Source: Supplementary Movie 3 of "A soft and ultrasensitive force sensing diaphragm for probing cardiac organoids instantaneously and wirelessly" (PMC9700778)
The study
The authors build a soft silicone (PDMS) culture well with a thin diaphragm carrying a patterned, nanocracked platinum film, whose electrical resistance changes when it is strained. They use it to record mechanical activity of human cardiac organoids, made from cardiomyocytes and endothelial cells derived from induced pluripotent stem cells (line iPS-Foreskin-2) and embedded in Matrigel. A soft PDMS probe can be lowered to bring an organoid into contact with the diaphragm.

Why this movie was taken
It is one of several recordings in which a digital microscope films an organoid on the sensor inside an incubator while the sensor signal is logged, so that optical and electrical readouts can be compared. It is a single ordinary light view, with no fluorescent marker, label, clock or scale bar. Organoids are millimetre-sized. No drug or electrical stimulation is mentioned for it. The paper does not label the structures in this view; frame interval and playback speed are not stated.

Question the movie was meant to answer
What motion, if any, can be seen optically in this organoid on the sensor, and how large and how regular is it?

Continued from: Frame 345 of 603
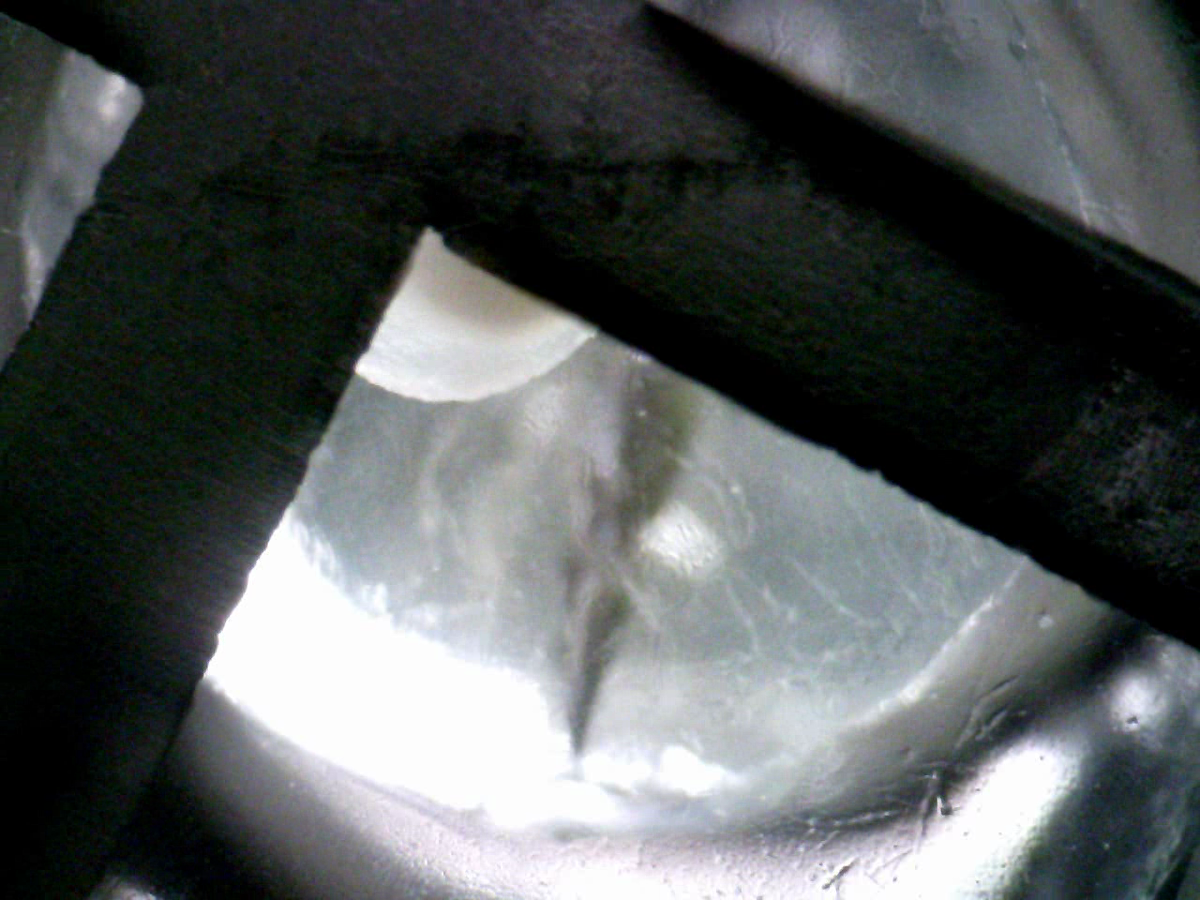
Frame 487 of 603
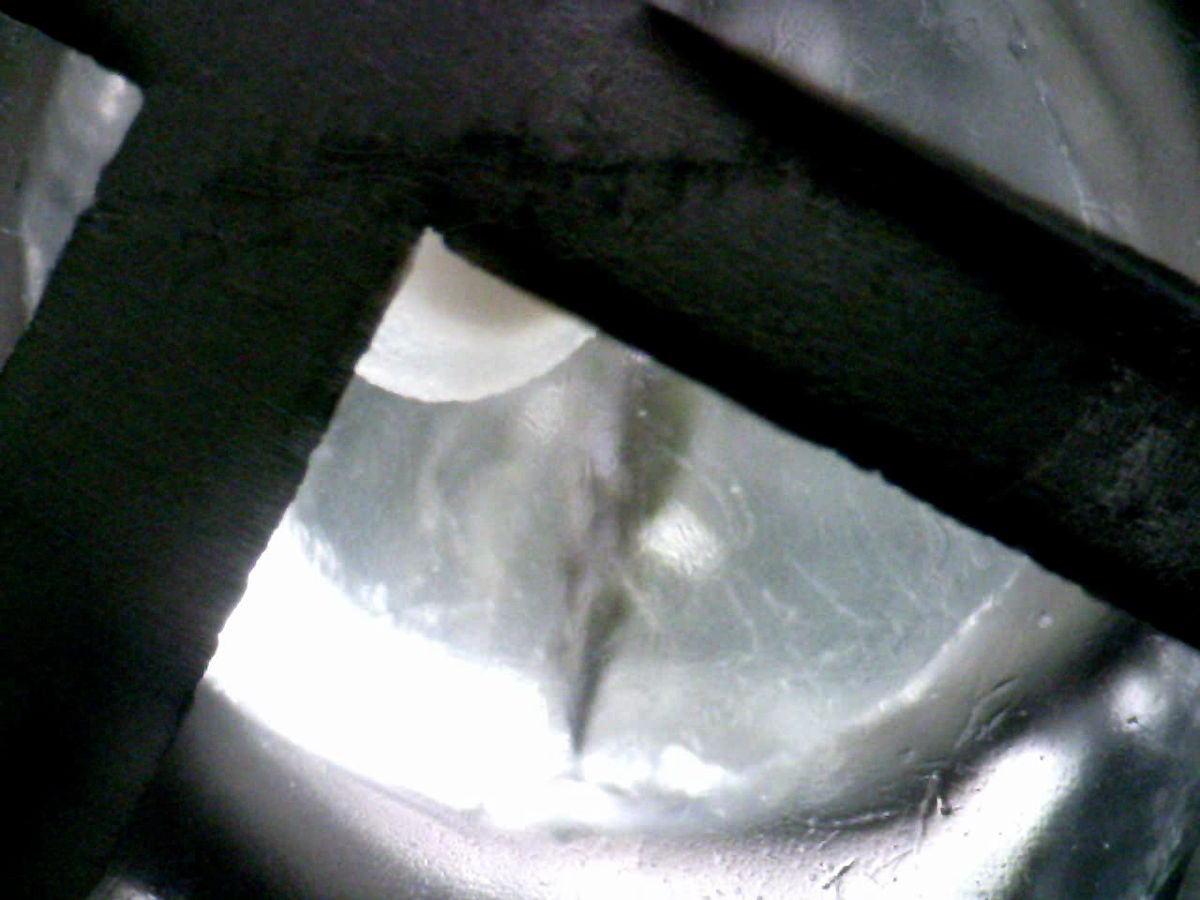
The organoid beats twice more, rising near frames 391 and 448, about 57 to 58 frames apart, and is at rest at frame 487. The inward movement of the cream margin and tan zone is still within a few percent of the first beat. There is no sign of fatigue, of alternating strong and weak beats, or of bursts separated by silence. Alternation is known from other cardiac tissue when calcium stores fail to refill between beats, so its absence suggests that the long rest is enough for the cells to reload.

The interval varies by only about half a frame, near the limit of the timing. In other iPSC-derived cardiac organoids baseline rates of about 18 to 57 beats per minute have been measured [PMC12657418, PMC5618030]. If this movie runs at an ordinary 30 frames per second, which is not stated, this one beats about 31 times a minute, well inside that range.

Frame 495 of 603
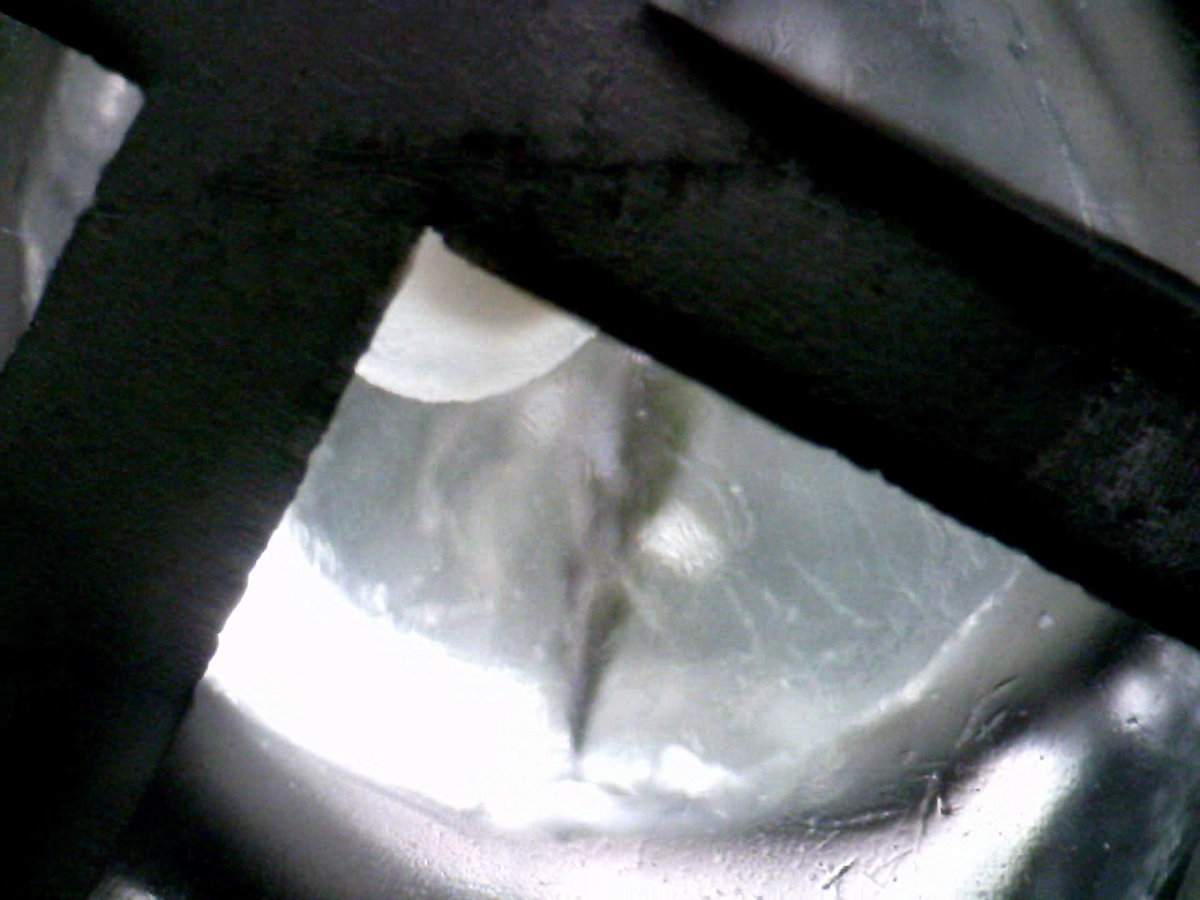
The organoid is between beats. The last contraction rose near frame 448 and ended by about frame 461, so both sides of the brief blackout fall in the resting part of the cycle. The cream margin, tan zone, fold and strands take the same resting positions before and after it.

The picture goes black just after the previous view. This is a break in the recording rather than anything the tissue did, and how much time it spans cannot be read from these frames alone. The matching position shows no residual contracture and no slip of the tissue on its support. It does not by itself show whether the rhythm carried on through the gap; that depends on when the next contraction comes.

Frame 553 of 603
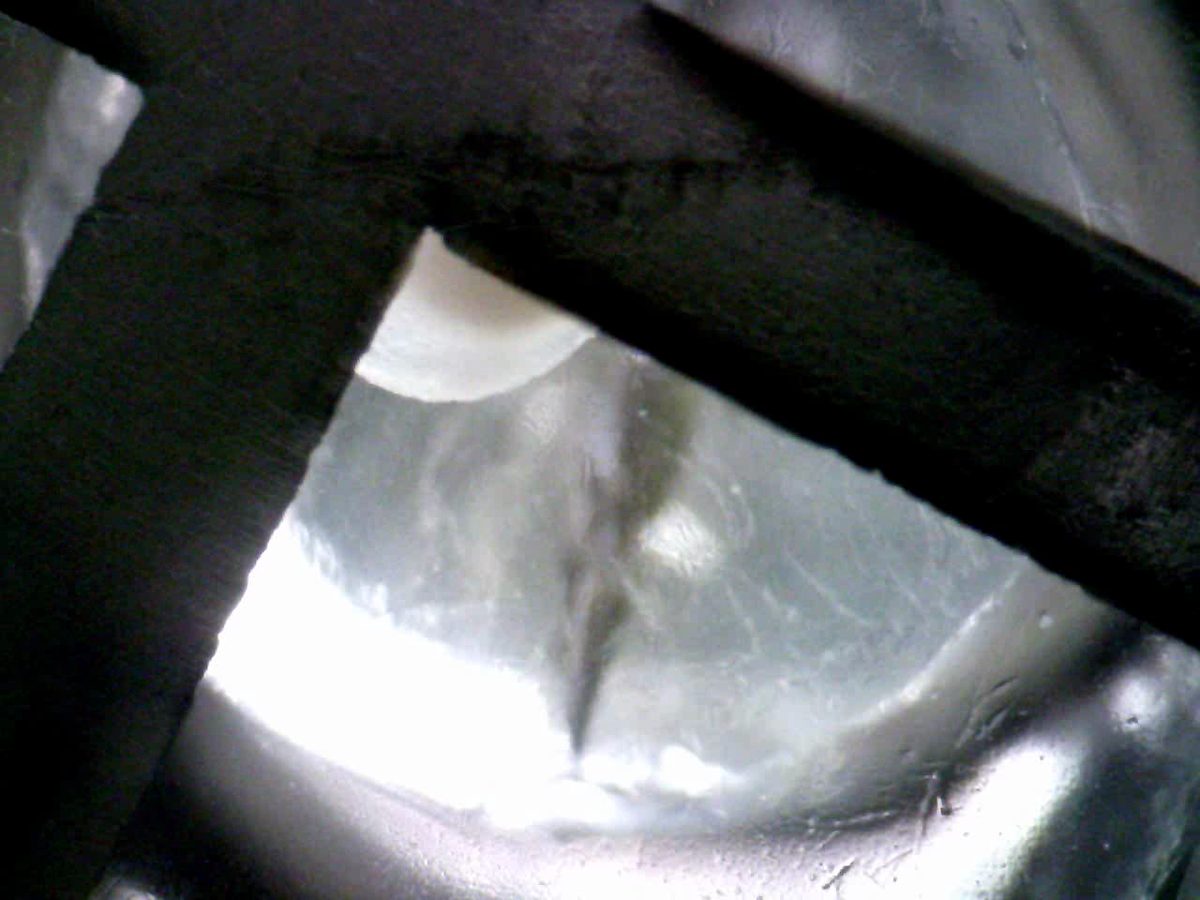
The organoid beats again after the blackout, rising near frame 507 and back at rest well before frame 553. The contraction has the same size and course as those before the break: a quick inward pull of the cream margin and tan zone, with the fold and spot swinging outward, and a slower return.

Counted straight through the black frames, this beat comes about 59 frames after the previous one, only a frame or so longer than the usual 57 to 58. Footage resumed at an arbitrary time would match the cycle this closely only by luck, so the black frames probably stand in for about as much time as they take up, and the tissue kept its rhythm through them. I find no earlier stretch that this footage repeats, so it counts as further beating rather than a replay.

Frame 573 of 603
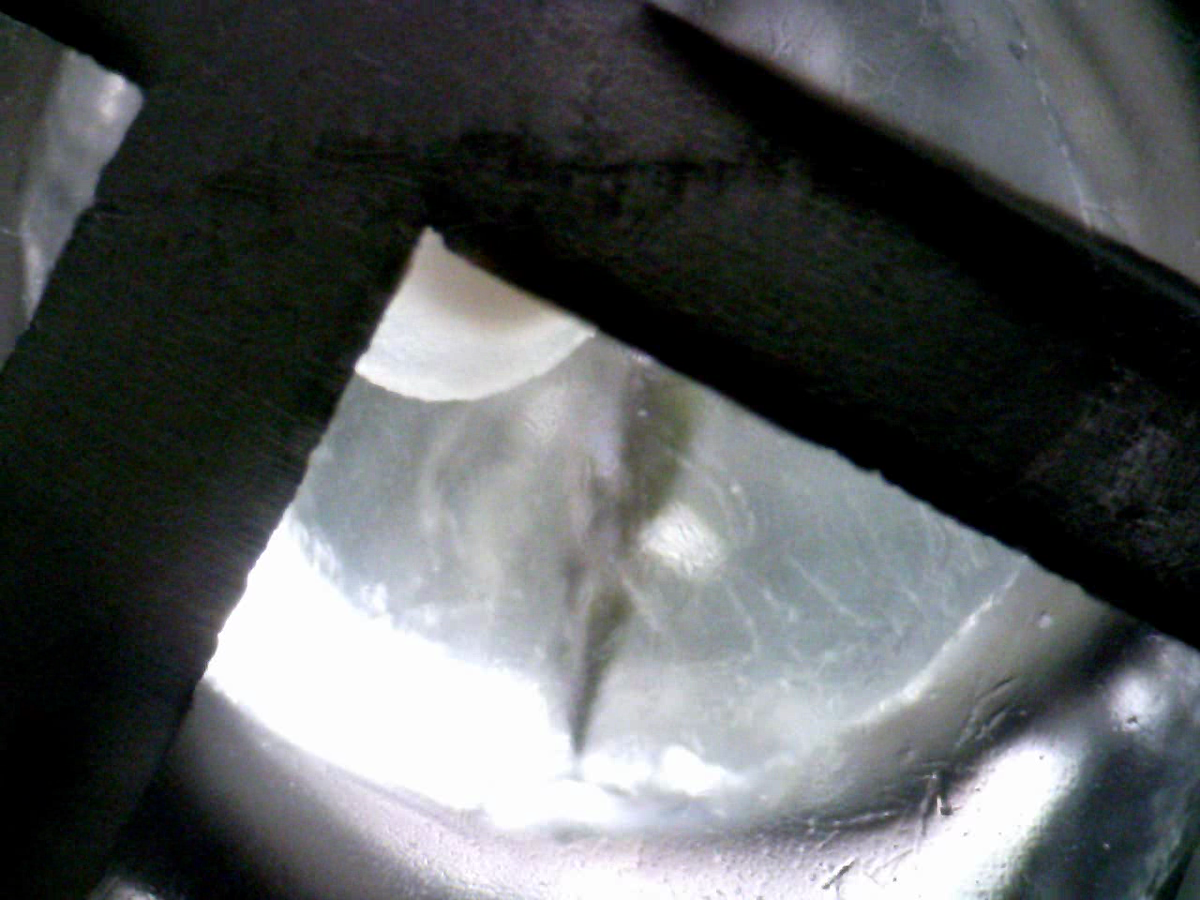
The organoid contracts again, rising near frame 565, about 58 frames after the previous beat. The cream margin and the tan zone reach their full inward shift within about four frames, and the fold and spot move outward together with them.

At frame 573 the tissue is caught partway through relaxation. The exposed margin has come most of the way back, while the tan zone and the floor features still hold about half of their displacement. The outer edge therefore lets go before the inner zone and the floor do. Sarcomeres relaxing at slightly different times across the tissue could cause this, as could passive recoil of gel and silicone that lags behind the muscle; the view does not separate them.

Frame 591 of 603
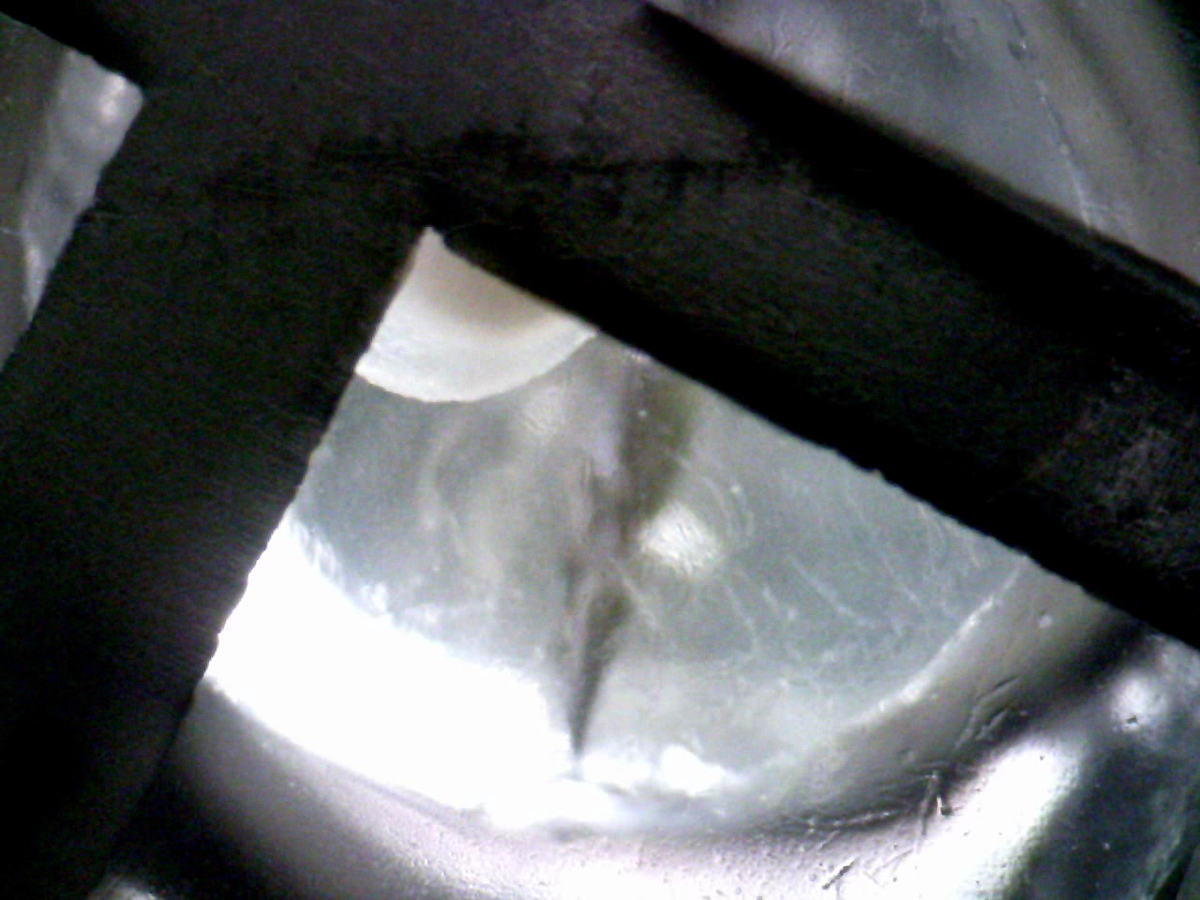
The organoid finishes relaxing in the first six frames or so of this interval and then rests. The cream margin, tan zone, fold and spot return to the positions they held before the beat and stay there to frame 591, with no second twitch and no undershoot.

A smooth return without an extra movement gives no sign of an afterbeat. In other cardiac cells, overloaded calcium stores can leak after a beat and trigger an extra contraction, so their quiet here suggests calcium handling steady enough to leave the timing to the pacemaker. That is inferred from motion alone, since nothing in this view reports calcium or voltage. The pause is the same as the ones before it, and quiescence is no longer a likely reading.

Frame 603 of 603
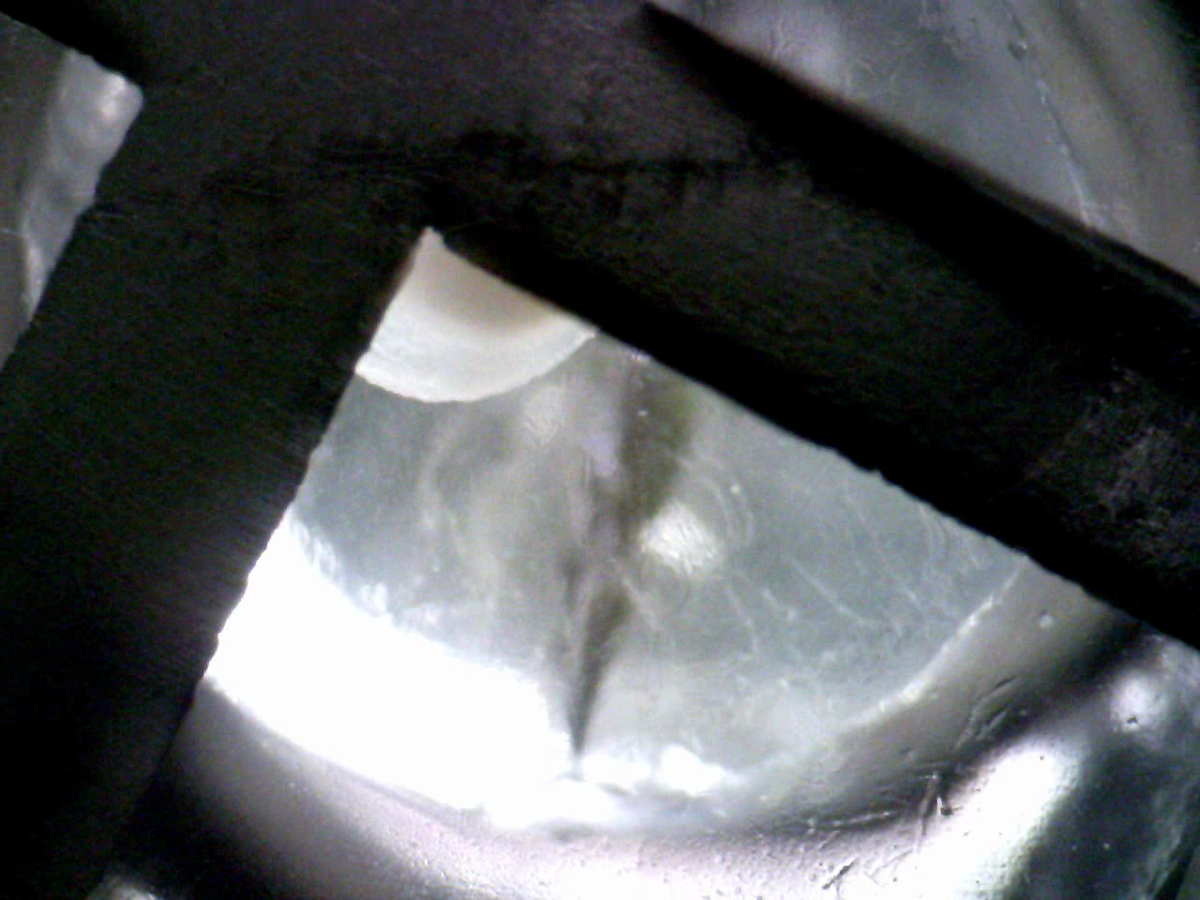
The organoid is at rest through these last 12 frames, in the pause after the contraction that rose near frame 565. The previous cycles ran about 57 to 58 frames, so the movie stops roughly 20 frames before the next beat would be due. The cream margin, tan zone, fold and strands hold their resting positions.

The tissue has now made ten beats. Their spacing varies by about 1% and their size by a few percent, without missed or extra beats or a trend. Each is a small movement, about 1% of the cream body's radius at the free margin and 2 to 3% at the tan boundary, which is why beat and rest are hard to tell apart by eye. Without a scale bar or a stated frame interval, neither can be turned into micrometres or seconds. The hidden part of the tissue may shorten more than its exposed edge.

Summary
In cardiac organoids generally, pacemaker-like cardiomyocytes depolarise spontaneously, gap junctions spread the action potential, and calcium release makes the sarcomeres shorten together. Here the mechanical end of that chain is visible. The cream body, probably the organoid, beats ten times, with rises near frames 46, 104, 162, 219, 276, 333, 391, 448, 507 and 565. In each beat the exposed margin and the tan inner zone draw inward beneath the bars within about four frames and ease back within about fourteen, and the tissue then lies still for roughly three-quarters of the cycle. At the same time the dark fold and bright spot on the floor shift outward and return a frame or two after the margin. Tissue that narrows sideways should thicken, so it is probably pressing on and tilting the diaphragm, which would open the platinum nanocracks; the sensor trace is not shown. A blackout of about four frames near frame 489 falls in a resting phase. The next beat comes only about a frame late, so the rhythm probably ran on through it. There is no contracture, creep, missed beat or extra beat.

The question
The organoid's motion can be seen, and it is small and very regular. At the free margin it is about 1% of the cream body's radius, most at the right-hand bar, and at the tan boundary 2 to 3%. Successive beats differ in size by only a few percent. The interval averages 57.7 frames and varies by about 1%, part of which is the one slightly longer interval across the blackout. Most of the movie's length is rest and the shift is tiny, so beats are easily missed when a few frames are compared by eye. The supplied line of pixels near the rim also misses them, because motion there is much smaller than at the tissue margin. The paper lists this recording as strong beating. If the movie runs at 30 frames per second, which is not stated, the rate is about 31 per minute, like the 30 per minute baseline measured in other iPSC-derived cardiac organoids [PMC5618030]. Without a scale bar the amplitude cannot be given in micrometres.

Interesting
First, material next to the tissue moves outward during contraction, less with distance, and hardly at all at the rim. Adherent cells pulling on their matrix should draw it inward, so pressing and tilting of the floor is more likely; confidence is moderate. A side view, or focus tracking of beads on the diaphragm together with the sensor trace, would test this.

Second, the tan boundary moves farther than the margin and relaxes later. The edge may be held by adhesion while the middle thickens, or a shading boundary may exaggerate a small change in surface slope; confidence is low. The pale rim and tan interior match the organoid filmed alone in the paper's second movie, which supports the cream body being tissue. Sectioning and staining for troponin T and CD31 would show where the muscle lies.

Third, the steadiness of interval and size suggests one dominant pacemaker site and full reloading of calcium stores between beats, but motion alone cannot show this. Calcium or voltage imaging would locate the site, and blebbistatin would show whether the floor motion and sensor signal need myosin.

